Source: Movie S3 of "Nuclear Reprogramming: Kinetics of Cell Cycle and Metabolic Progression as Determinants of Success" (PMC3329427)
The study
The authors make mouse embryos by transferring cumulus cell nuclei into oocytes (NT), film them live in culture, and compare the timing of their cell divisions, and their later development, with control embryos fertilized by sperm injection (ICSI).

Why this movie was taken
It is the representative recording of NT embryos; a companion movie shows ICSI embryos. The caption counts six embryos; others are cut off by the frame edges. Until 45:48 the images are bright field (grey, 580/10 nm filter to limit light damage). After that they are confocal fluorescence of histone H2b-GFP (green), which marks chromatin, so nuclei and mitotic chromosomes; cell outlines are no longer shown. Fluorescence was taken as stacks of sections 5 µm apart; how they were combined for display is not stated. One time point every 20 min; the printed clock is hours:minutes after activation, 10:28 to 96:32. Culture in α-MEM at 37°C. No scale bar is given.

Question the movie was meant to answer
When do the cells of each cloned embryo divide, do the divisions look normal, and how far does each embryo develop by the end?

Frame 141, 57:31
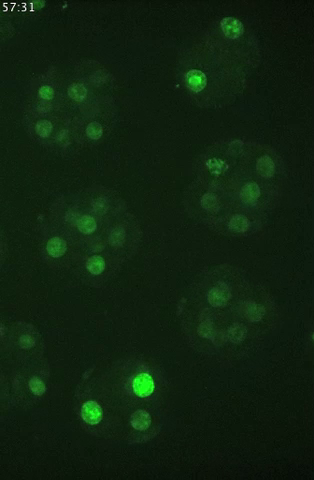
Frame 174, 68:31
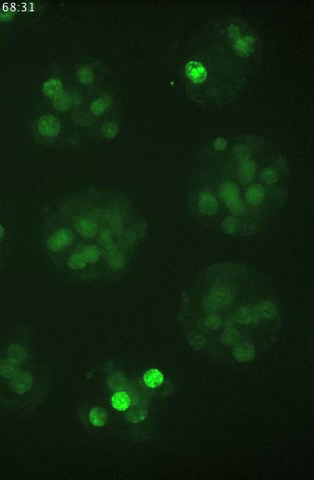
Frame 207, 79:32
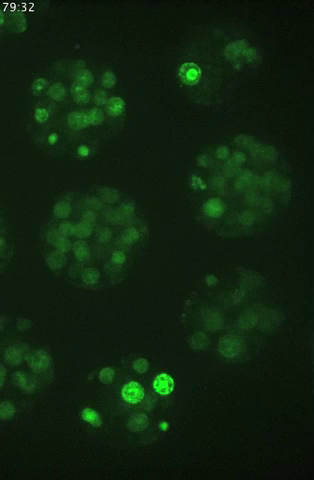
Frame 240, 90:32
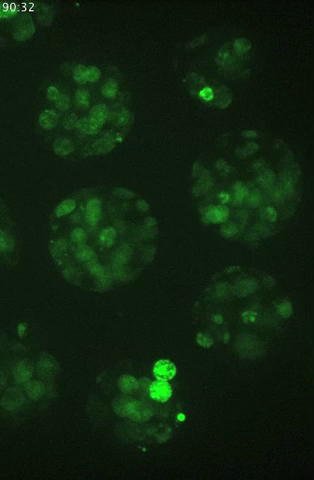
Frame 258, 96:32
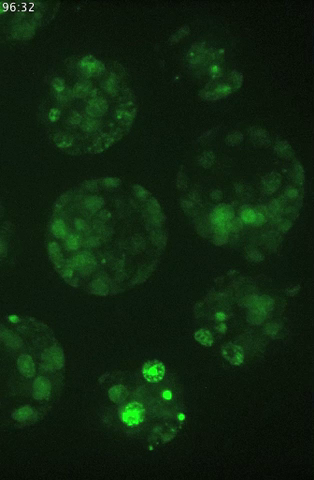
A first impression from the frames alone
One unusually large, bright nucleus may divide directly into four chromatin masses. Seen: a nucleus larger and brighter than its neighbours is present by 76:52 and at 79:12, and looks bilobed at 81:32. The notes record overlapping chromatin condensing at 82:12 and four compact masses at 82:52, two bright and two dimmer. A jagged condensed mass lies close by at 79:32. Inference: the long-lived bright nucleus makes a tetraploid or binucleate cell dividing on a multipolar spindle more plausible than two neighbours dividing together. If so, an embryo can cavitate despite a highly abnormal division.

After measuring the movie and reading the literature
Two overlapping nuclei may have divided at once
In one cloned mouse embryo that later formed a blastocyst, a spot that looked like one giant nucleus splitting into four is somewhat better read as two sister nuclei lying over each other in the picture and dividing together, but the deciding views (cell membranes and separate depth sections) are not in the movie.

The tests that would settle this claim are missing: there is no membrane view, no separate depth section, no spindle marker and no reliable DNA measure. What follows concerns one event in one embryo.

A cloned mouse morula, which later forms a blastocyst, contains what looks like a giant bright nucleus breaking into four chromatin masses. The masses are real. The disc is bilobed at 81:32, condensed at 82:12 and in four at 82:52. At 82:52 three are bright and one is dim; two bright and two dim appear 20 minutes later.

Its origin is less unusual than it looks. About 12 hours earlier a cell divides into two nuclei that stay side by side for some five hours and then overlap in the picture. Shortly before mitosis the outline stretches, and two discs fit it better than one ellipse in 3 of 7 frames tested (error 52.5 to 32.6 at frame 214); in the other four the fit cannot decide. When chromatin condenses there are already two unequal masses.

I therefore favour two sister cells dividing together, at 0.55. The paper reports that sister cells keep similar cycle lengths (Fig S4). In this embryo, 3 of 3 sister pairs followed by eye at the eight-cell stage divided within 100 minutes of each other, but only 1 of 3 in the same frame. Exact synchrony is thus possible but not the rule. A normal neighbouring pair also lay as close.

Other measurements go against this reading. The two bright daughters are brighter than 10 of 10 other newborn nuclei measured in the embryo, though no larger, and each carries more signal than one parent nucleus did before the overlap. They may be nearer the lens, or may hold extra DNA; displayed brightness also rises with condensation, so I cannot tell. This leaves room for a fused nucleus dividing in two beside a dim neighbour (0.17), a binucleate cell making four sets (0.20), or one nucleus making four (0.08).

The authors' own fusion movie shows one plate and two daughters, and induced binucleate mouse blastomeres usually merge their spindles (PMC6811537). Both make four sets from one cell less expected. In the three companion movies sampled, 0 of 3 showed such a division.

Figures 1-3, S3 and S4 do not show this event. The inference that an embryo cavitated despite a highly abnormal division is not established here. Nothing new has been shown; the original sections could still change that.

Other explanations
1) One binucleate cell after failed cytokinesis at f178-179, giving four sets (0.20). For: A and B stay in contact or overlap for about 12 h and enter mitosis in the same frame. Against: touching sisters also occur in a normal pair; in S5 united nuclei make one plate and two daughters; PMC6811537 finds spindles of binucleate blastomeres usually merge. No membrane evidence.
2) A and B fused into one tetraploid nucleus dividing in two (the bright pair) beside an ordinary dim neighbour (0.17). For: near-round outline f203-210; daughters brighter than 10 of 10 controls and than A. Against: daughters not larger than controls (82 and 131 px against 85-193); requires an unrelated neighbour to divide in the same frame; the two discs at f214 have similar fitted amplitudes (34, 45).
3) One fused nucleus making all four sets on a multipolar spindle, the first reader's wording (0.08). For: round outline f203-210, star-shaped chromatin at f216, extra brightness. Against: two discs at f212-214, two masses at f215, unequal pairs from f218.
4) Splice or compression artefact: rejected; frame differences are about 3-6.7 grey levels and the products persist for hours.

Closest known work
Nearest: PMC3329427 (source, opened), same embryos and probe: sister synchrony, cytokinesis failure, and a blastocyst after cell fusion in S5. Differs: its examples begin at the two- to four-cell stages, with membranes drawn.
PMC6811537 (opened): mouse blastomeres made binucleate at the 4-8 cell transition form two spindles that merge into one; multipolar spindles rare (18.4% of binucleated divisions, 11.4% of controls). Earlier stage, induced.
PMC7618924 (opened): multipolar division in 2 of 223 blastocyst-stage divisions in human embryos, three daughters, which survive; slippage in 3 of 255 mouse divisions. Same kind of claim, other species.
PMC6284596 (opened, searched passages): tetraploidised mouse embryos with extra centrosomes at blastocyst stage.
PMC3813513 (opened, searched passages): cloned mouse embryos imaged for segregation errors in divisions one to three.
Abstracts only: PMC6972754, PMC9528162, PMC4820631 (segregation errors, multipolar zygotic division, mosaic aneuploidy compatible with blastocyst formation).
Left as new: nothing shown; only an undecided single event at late morula in a clone.

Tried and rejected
H2b-GFP total as DNA content: rejected, since it changes with condensation (26650 to 35431 in two frames) and with depth. Sum against maximum projection: not separable (f214 MSE 32.6 and 35.2), so I do not claim that overlap explains the extra brightness. Disc fit at f203-210: does not decide. Cell outlines from faint cytoplasm: no boundary resolved. My earlier size control used one pair; enlarged to 10 usable nuclei, which kept the size result but showed the bright daughters brighter than all 10. Sister synchrony counted by eye: same frame in 1 of 3 pairs, so the probability of my reading was lowered from 0.72 to 0.55. Blob count as a base rate: picks up interphase nuclei, not used. Bright field before 45:48 shows no fused cell in this embryo by eye.

